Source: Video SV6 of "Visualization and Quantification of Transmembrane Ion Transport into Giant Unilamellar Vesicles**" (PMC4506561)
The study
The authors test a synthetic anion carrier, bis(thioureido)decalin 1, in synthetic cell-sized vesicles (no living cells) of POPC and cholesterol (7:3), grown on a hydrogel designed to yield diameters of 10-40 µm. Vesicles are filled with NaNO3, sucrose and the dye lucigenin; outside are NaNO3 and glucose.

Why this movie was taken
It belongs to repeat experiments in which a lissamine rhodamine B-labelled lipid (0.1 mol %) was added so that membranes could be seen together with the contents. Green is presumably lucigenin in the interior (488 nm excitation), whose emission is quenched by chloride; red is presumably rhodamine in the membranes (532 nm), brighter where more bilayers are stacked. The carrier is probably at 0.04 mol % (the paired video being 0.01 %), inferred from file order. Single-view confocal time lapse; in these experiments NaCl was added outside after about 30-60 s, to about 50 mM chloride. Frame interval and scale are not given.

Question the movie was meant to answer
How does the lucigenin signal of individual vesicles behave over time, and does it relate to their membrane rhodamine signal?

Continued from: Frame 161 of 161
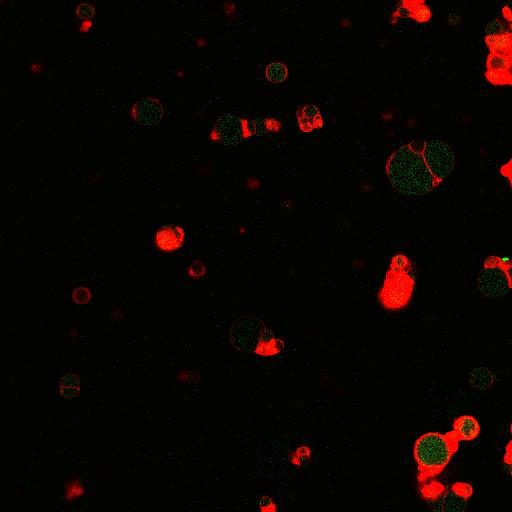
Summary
These protein-free vesicles hold lucigenin, nitrate and sucrose behind POPC/cholesterol bilayers. The decalin carrier is thought to take chloride in and nitrate out, keeping charge balanced, while entering chloride quenches lucigenin. Frame interval is unknown, so times are frame numbers, and NaCl addition itself is not visible. A disturbance at frame 6 and brief dips through frame 9 reverse, so they reflect movement or focus, perhaps the addition. Sustained quenching begins at about frames 12-13 in most vesicles. The fast ones reach half their starting signal by about frames 19-22, the largest pair by frames 29 and 34, the top-centre vesicle by about frame 43. The thick-rimmed vesicle at lower right starts only near frame 27 and reaches half near frame 150. The fast vesicles level off at about 9-12% of start; the thick-rimmed one is still falling, at 48%, when the movie ends. Rims and septa hold, with no visible rupture.

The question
Individual lumens lose lucigenin signal gradually, at unequal rates, and the fast ones converge on a similar fraction of their start. Membrane rhodamine is related to this, imperfectly. Across 24 lumens, brighter rims go with more signal left at frame 41 (rank correlation about 0.6). The two slowest, the lower-right vesicle and the one joined to it, have the brightest rims apart from one lumen in the top-right cluster; the seven faintest-rimmed lumens all reach half between frames 19 and 29. The delayed start of the thick-rimmed vesicle fits chloride crossing several bilayers in series. Yet some small compartments with strong rhodamine, such as the end of the chain, are fast. In the paired movie sd6, the two vesicles with the brightest rims likewise keep about 75% and 99% of their signal, while most others fall to 12-40%. Rhodamine is partly saturated, and clusters and tangential sections confuse it. This movie has no control; in sd2, whose conditions I could not confirm, 15 of 17 vesicles keep at least 87% of their signal, so imaging alone need not cause the losses.

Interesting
1. The largest pair's lumens start equally bright, differ by about a fifth at frame 29 and a third at frames 61-81, then draw together to about a tenth in the last frames, the smaller always dimmer. This fits the same end point reached at different speeds, with a septum that passes anions too slowly to equalise them. The difference is certain, the explanation less so. Bleaching one lumen locally would not trace anions; fitting both time courses in many pairs, against septum area, would test this.

2. Faint-rimmed vesicles still differ in rate. Larger ones tend to be slower, but the lumen below the centre breaks this: it is about as large as either lumen of the slow largest pair, yet fast. It also began with half the lucigenin signal of its neighbours. Carrier may partition unevenly during swelling and then stay put: a related decalin bisthiourea appears trapped in the vesicle where it was incorporated (PMC5947650). Confidence in the difference is moderate to high, in the cause low. A fluorescent carrier and a pore-based lamellarity test on the same vesicles would help.

3. Many vesicles look narrower in section by frame 41, by about 5% in the large ones and 9-12% in small ones, and several partly re-widen later. Added salt could draw water out, concentrating dye and anions, but a shifted section also affects small vesicles most. Confidence in the narrowing is good, in its cause low. Z-stacks with osmotically matched chloride addition would decide.

